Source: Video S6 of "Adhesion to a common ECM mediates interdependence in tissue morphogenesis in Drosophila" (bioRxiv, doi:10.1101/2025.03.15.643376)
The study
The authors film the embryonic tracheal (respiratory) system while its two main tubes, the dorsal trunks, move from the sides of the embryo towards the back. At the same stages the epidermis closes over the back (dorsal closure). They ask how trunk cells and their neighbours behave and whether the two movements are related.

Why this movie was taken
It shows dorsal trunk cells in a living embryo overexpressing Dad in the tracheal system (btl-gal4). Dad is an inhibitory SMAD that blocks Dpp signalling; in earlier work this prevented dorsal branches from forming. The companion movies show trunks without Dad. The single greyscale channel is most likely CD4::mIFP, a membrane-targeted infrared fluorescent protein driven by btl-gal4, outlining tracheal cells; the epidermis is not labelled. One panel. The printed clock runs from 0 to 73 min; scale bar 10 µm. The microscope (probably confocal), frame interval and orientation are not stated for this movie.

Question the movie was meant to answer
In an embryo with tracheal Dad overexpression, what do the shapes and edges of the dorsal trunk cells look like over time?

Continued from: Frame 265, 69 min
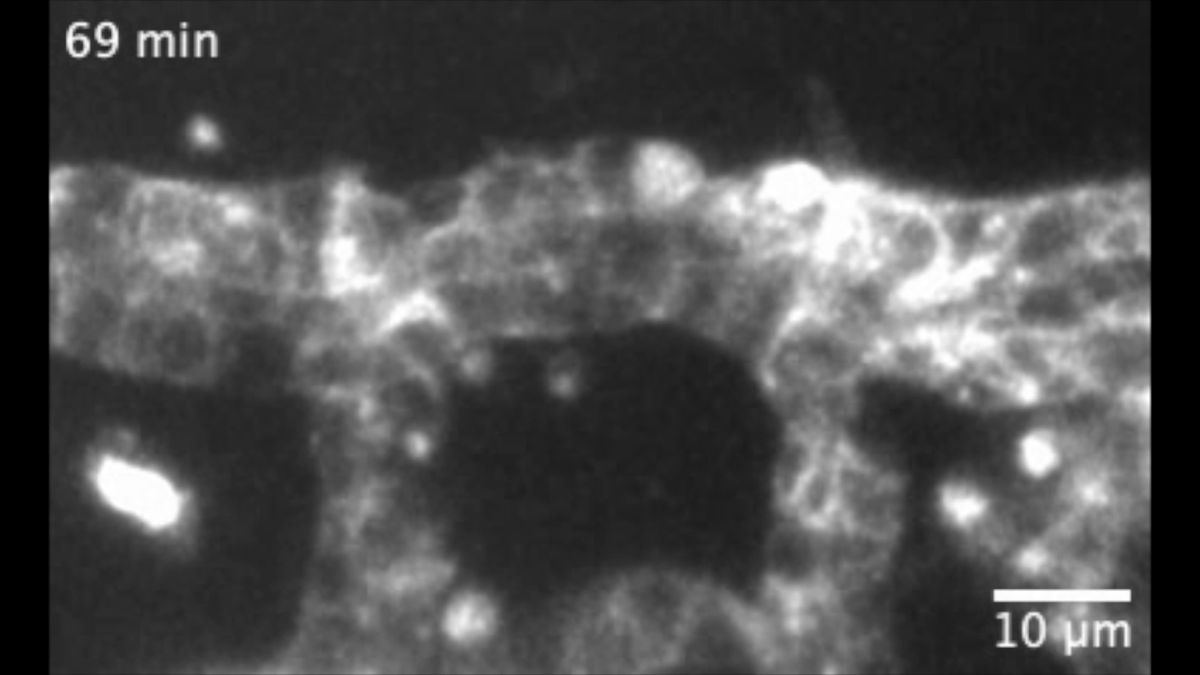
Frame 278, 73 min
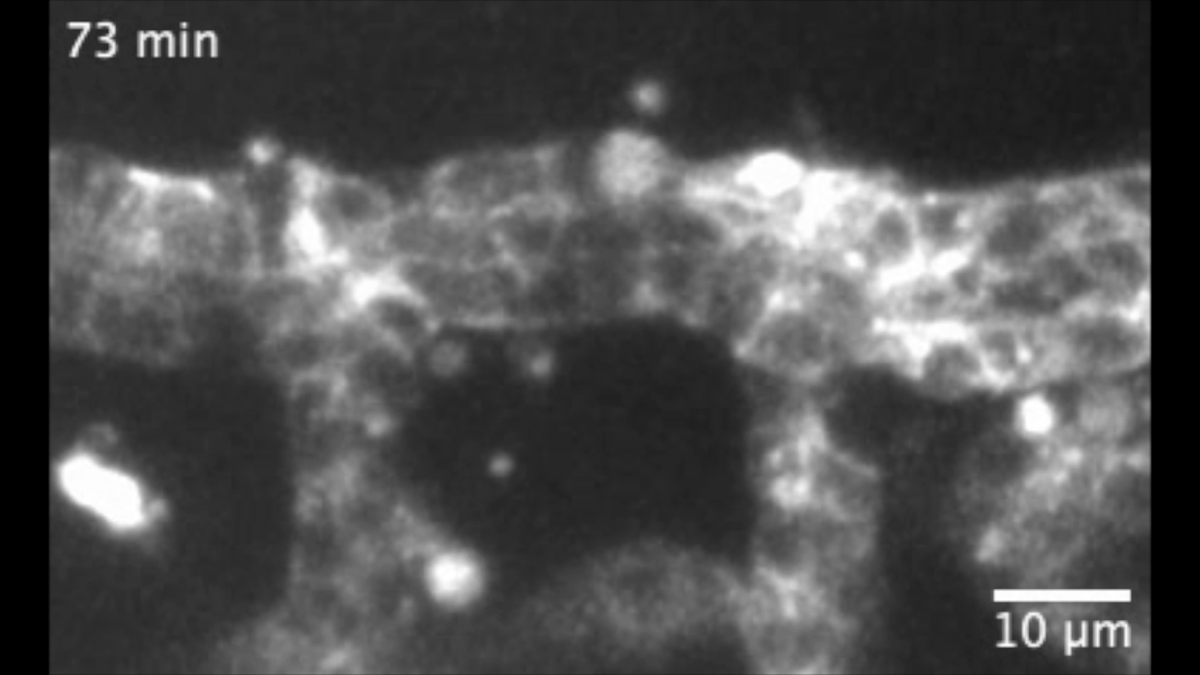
The trunk ends the recording still a connected tube, moving dorsally by only about 0.5–1.3 µm while sliding roughly 1.5–2.5 µm lengthwise with the connectives, which is probably drift. The domed cell ventral to it blurs from about 70 min and now rises up to about 2 µm, so the space between them no longer widens; this weakens the case that the trunk gains ground on ventral tissue.

The outer round body separates from the inner one by another 1 µm or so and bulges beyond the dorsal edge, consistent with extrusion, though it remains attached. A small body appears between them around 71 min, then lies free by 72 min and about 5 µm dorsal to the outer one at 73 min. It may be a shed fragment or macrophage cargo entering focus.

The protrusive cell's projection fades and shortens to roughly 4 µm, possibly partly through focus. Over 73 min, single filopodia of the Dad-expressing trunk cells came and went, but this site kept protruding almost throughout and none became a branch stalk here, so visible dorsal movement did not require dorsal branches.

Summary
The dorsal trunk is a continuous epithelial tube of tracheal cells with probable transverse connectives joining it ventrally. Dad should block the cells' response to Dpp and so prevent dorsal branches. From 0 to 73 min the trunk stays connected and its free edge shifts dorsally by roughly 17 µm, an amount that includes embryo or stage drift. The advance is steady until about 35 min, stalls until 42 min, then resumes more slowly and unevenly; the middle moves ahead at 52–60 min and the whole tube then advances together. Protrusions recur at the same sites, close to opposite the connectives and about 30 µm apart: one site protrudes almost throughout, a mid-trunk site repeatedly from 16 min. Individual filopodia turn over, up to about 8 µm at 20 min and as a forked projection at 44 min, but no cell body follows. Between 28 and 35 min two compact round bodies form in the brightest group, and one moves away from its neighbour and bulges from the edge by 73 min. Without branches to pull it, the trunk is probably moved by its own cells, attached tissues or both; this movie cannot separate them.

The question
Trunk cells with Dad remain compact, rounded to polygonal or columnar, and tightly joined. Their dorsal edge is mostly smooth or gently scalloped, yet it carries fine protrusions concentrated in a few cells: faint spikes at 0 min, a fan plus mid-trunk filopodia at 20 min, a forked projection at 44 min, and short or faint ones at 60 and 73 min. The protrusive sites last far longer than any one filopodium, and none becomes a branch stalk. The study's high-magnification movie of a trunk without Dad also shows fine protrusions, beside the base of a dorsal branch. Losing the branch therefore does not abolish protruding trunk cells. The movie answers the descriptive question fairly clearly, with limits: saturation hides some cells, focus changes, and faint protrusions may be missed. One embryo cannot show whether Dad changes their number or length, or whether they drive movement.

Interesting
First, protrusive sites persist once per segment although no branches form. These cells may still respond to FGF, may have been would-be branch cells, or may hold on to a segmentally repeated structure such as the tendon-cell lines that cross the trunk in a companion movie. I am confident of the sites, not the cause. Blocking FGF receptor signalling, labelling tendon cells here, or locally ablating protrusive cells and tracking the trunk and its recoil, would test this.

Second, a cell with a dark interior fills with signal at 28–30 min, rounds up, and its centre moves from about 5 µm to 10 µm from its neighbour between 45 and 73 min, while other bright bodies travel independently from the start of the movie. Trunk cells may be extruding or dying, with macrophages carrying debris. In other embryonic epithelia, losing Dpp signalling lets JNK trigger apoptosis (PMC4220000), so Dad could contribute; strong overexpression or a focal shift are alternatives. Confidence is low to moderate. A caspase reporter, a macrophage marker and control embryos would help.

Third, the trunk's ventral border between two connectives changes from nearly flat at 20 min to an arch about 2 µm high at 52–60 min, and is somewhat flatter by 73 min. Connectives may restrain the tube while it is moved dorsally. Confidence is low because focus shifts; three-dimensional tracking and laser cutting of connectives would test it.

